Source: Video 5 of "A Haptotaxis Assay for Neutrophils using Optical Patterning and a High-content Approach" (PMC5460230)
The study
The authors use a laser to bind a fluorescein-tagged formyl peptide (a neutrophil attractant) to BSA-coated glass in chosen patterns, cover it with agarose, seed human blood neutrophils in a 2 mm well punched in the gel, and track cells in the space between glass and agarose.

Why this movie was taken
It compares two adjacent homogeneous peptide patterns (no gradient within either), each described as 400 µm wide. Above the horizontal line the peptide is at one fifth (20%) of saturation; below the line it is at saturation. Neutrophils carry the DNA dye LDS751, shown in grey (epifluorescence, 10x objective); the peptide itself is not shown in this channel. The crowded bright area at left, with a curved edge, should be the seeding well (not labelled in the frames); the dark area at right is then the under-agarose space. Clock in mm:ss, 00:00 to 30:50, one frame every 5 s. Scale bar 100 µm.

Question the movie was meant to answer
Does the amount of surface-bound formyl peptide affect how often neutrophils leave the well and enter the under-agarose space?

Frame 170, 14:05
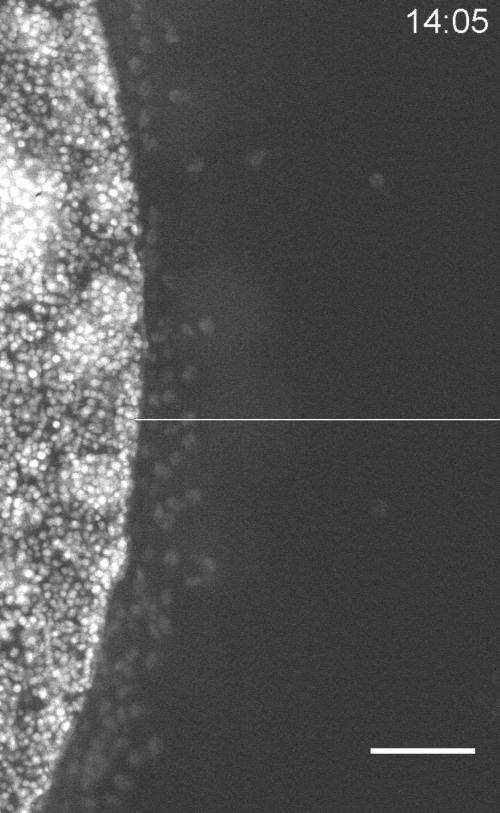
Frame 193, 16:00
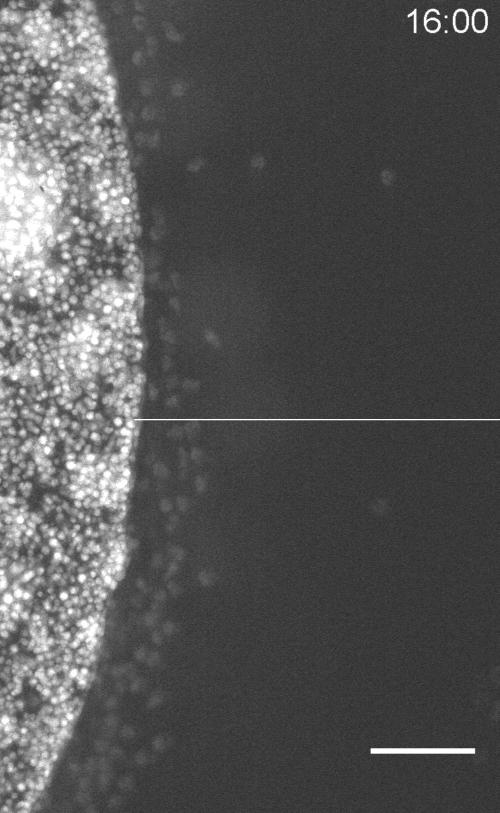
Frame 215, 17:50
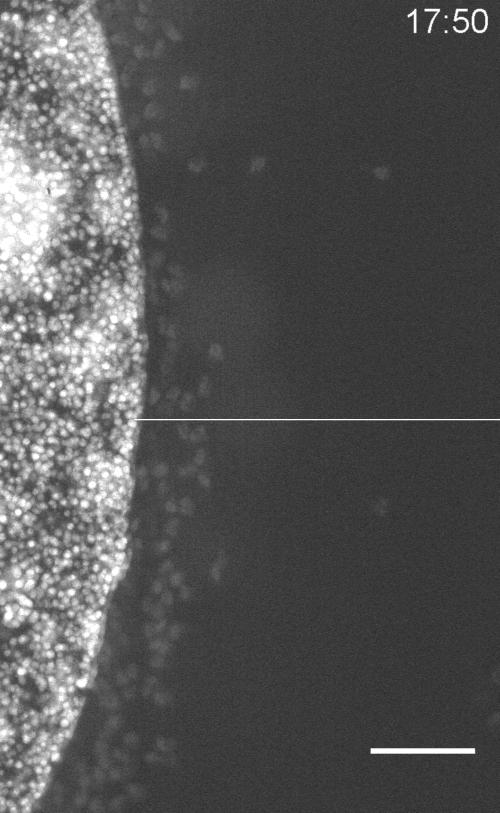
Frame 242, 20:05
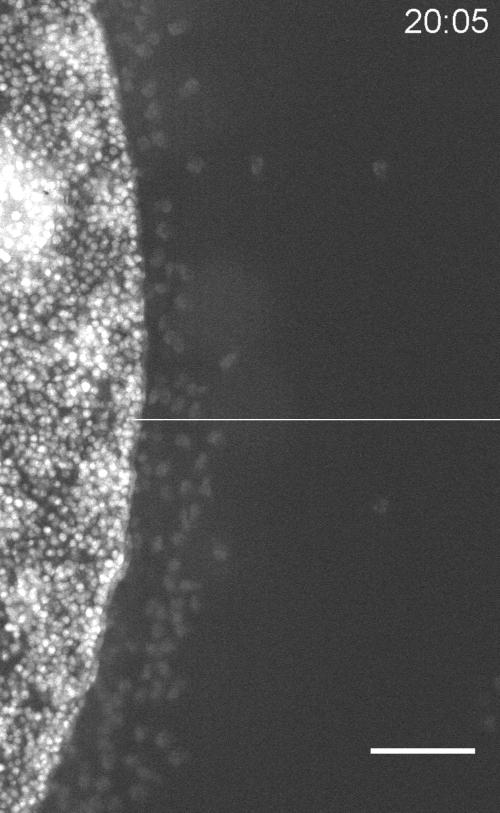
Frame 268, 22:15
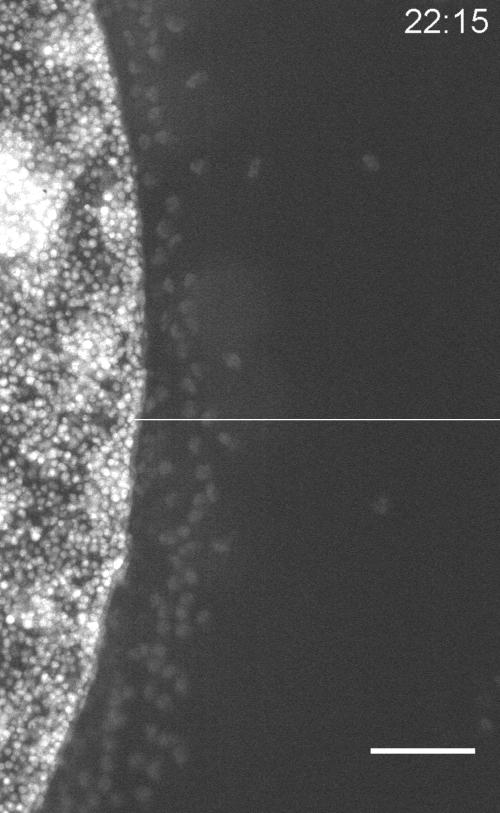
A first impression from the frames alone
Entrant band detaches from the well and leaves a sparse strip although the reservoir is still packed. Seen: by about 16:00-17:35 most saturated-side nuclei sit in a loose band separated from the gel edge by a thinly occupied strip, and the strip persists to 30:50. The well behind it stays crowded. The gap is weaker near the lowest part of the edge. Inference: random crawling out of a constantly full reservoir should keep density highest at the edge. A depleted strip suggests that entry fell while earlier entrants moved outward together. Neutrophils could be stripping, cleaving or internalising the bound peptide and so making their own outward gradient on a nominally uniform pattern. FPR1 desensitisation in waiting cells, mutual repulsion or a change in gel sealing are alternatives.

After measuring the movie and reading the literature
Thin strip behind crawling neutrophils is small, patchy
After about 15 minutes neutrophils that crawled under the gel on saturated peptide leave one stretch of the well wall thinly occupied, but the strip is small and patchy, and a temporary lull in entry plus the outward drift seen on both peptide doses could explain it without a self-made gradient.

Neutrophils crawling out of a full well over an evenly coated surface might be expected to stay densest at the doorway. The first reader saw instead, on saturated peptide, a band of cells with a thin strip behind it.

Three tests are missing: there is no replicate of this pattern, the peptide is not imaged, and I did not simulate whether the measured entry and drift produce a strip of this size.

The strip is seen, but it is weak. In the named stretch, 90-240 um below the line, the zone 8-28 um from the wall held fewer nuclei than the zone 28-48 um at 6 of 7 snapshots from frame 185 and an equal number in one; only frame 365 (1 against 10) is significant by itself. Over the whole saturated half 1 of 9 snapshots is (8 against 21). Late in the movie 6 of 7 saturated wall sectors show a thinner inner zone, but so do 5 of 8 low-peptide sectors. Artificial nuclei placed in the strip are detected, so it is not simply glare. I had thought that nuclei are dim there; a control shows that much of that dimness comes from the filter beside the bright well.

That entry fell is supported, as a lull. Net entry on the saturated side went from 4.6 cells per minute to 0.6-0.9, then back to 2.1-2.4, while the low side stayed between 0.75 and 1.8. The band is not cut off: in the named stretch, cells beyond 30 um rose from 18 to 33 in the last nine minutes.

Cells drift outward on both doses. The paper reports such a bias even without attractant and attributes it to repulsion from the crowded well. A lull carried outward is my preferred explanation, at about 0.55. One point is awkward: the strip is thinnest after entry had recovered.

A self-made gradient is not demonstrated and not excluded. In its favour, during the lull drift on the saturated half rose from 1.6 near the wall to 2.7 um/min far out, and not on the low side. Against it, the stretch with the strip shows no rise (2.6, 2.3, 2.5), and the front and rear of the saturated population overlap (2.2 and 1.7). In Dictyostelium, directed motion is confined to the front. Video 2, on bound gradients, keeps its edge zone occupied, with a mild peak farther out at the end.

The paper plots entry over two hours (Fig. 8) too coarsely to show the lull, and I found no mention of the strip. One movie and few cells make this a minor observation.

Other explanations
Self-made outward gradient from stripping, cleaving or internalising the peptide (about 0.15). For: front density peak, stronger at high attractant, is its signature in Dictyostelium; in frames 185-290 drift on the saturated half rises with distance, 1.6 [1.1-2.1] to 2.7 [2.1-3.2], and not on the low side (1.3, 2.3, 1.5); in frames 290-371 the lowest saturated sector is also fastest at the front (0.5-1.0 vs 2.8). Against: no such rise in the 90-240 um sector where the strip is (2.6, 2.3, 2.5) or in the whole half later (1.3, 1.3, 1.7); front 30% vs rear 70% on saturated 2.2 [1.7-2.8] vs 1.7 [1.3-2.0], overlapping. Cells that got far may simply be the faster ones. Decisive test (peptide imaging) cannot be run here.

FPR1 desensitisation of waiting cells (about 0.10). For: large fall in entry on the saturated side. Against: entry recovers; Fig. 8 rises to about 50 min, although the movie's clock may not start with the assay. Not tested.

Chance patchiness, no special strip (about 0.15). For: 1 of 9 snapshots significant, 5 of 8 low sectors show the same. Against: 6 of 7 snapshots in the named sector go one way, and nuclei there would be detected.

Local gel sealing or mutual repulsion (about 0.05). Not tested; the edge is stable.

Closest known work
PMC4794234 (Tweedy et al. 2016; passages opened), nearest for the band: Dictyostelium leaving a well under agarose form a front density peak by degrading soluble folate, more pronounced at high attractant; a simulated repellent gives no peak. Same: peak away from a full well. Different: hours and millimetres, soluble ligand, directed motion confined to the front; here the rear also drifts outward (1.7 um/min).

PMC5460230 (source; opened): outward bias and dose-dependent entry are the same; strip, band and lull not described.

PMC5578429 (self-generated LPA gradients; listing only) and PMC5098208 (surface-bound chemokine device; listing only): related, not tested.

Left as new: a minutes-long lull in entry and a patchy strip on uniform bound formyl peptide, one movie. No neutrophil paper on this was found in six searches.

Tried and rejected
- Glare hiding normal nuclei in the strip: rejected by injecting artificial nuclei.
- Near-wall dimness as a main cause (in my first draft): withdrawn. An identical injected nucleus also measures low within 14 um.
- "Drift equal at all depths" (first draft): narrowed. On the saturated half it rose with distance in frames 185-290.
- Drift of the frame, duplicate frames, bleaching: not seen.
- Sideways feeding of the band: mean drift along the wall 0.3-0.6 um/min.
- Track crossings as the entry measure: too fragmented; net counts used.
- Video 1 density: detector fails on later frames (false marks, misplaced edge); not used.

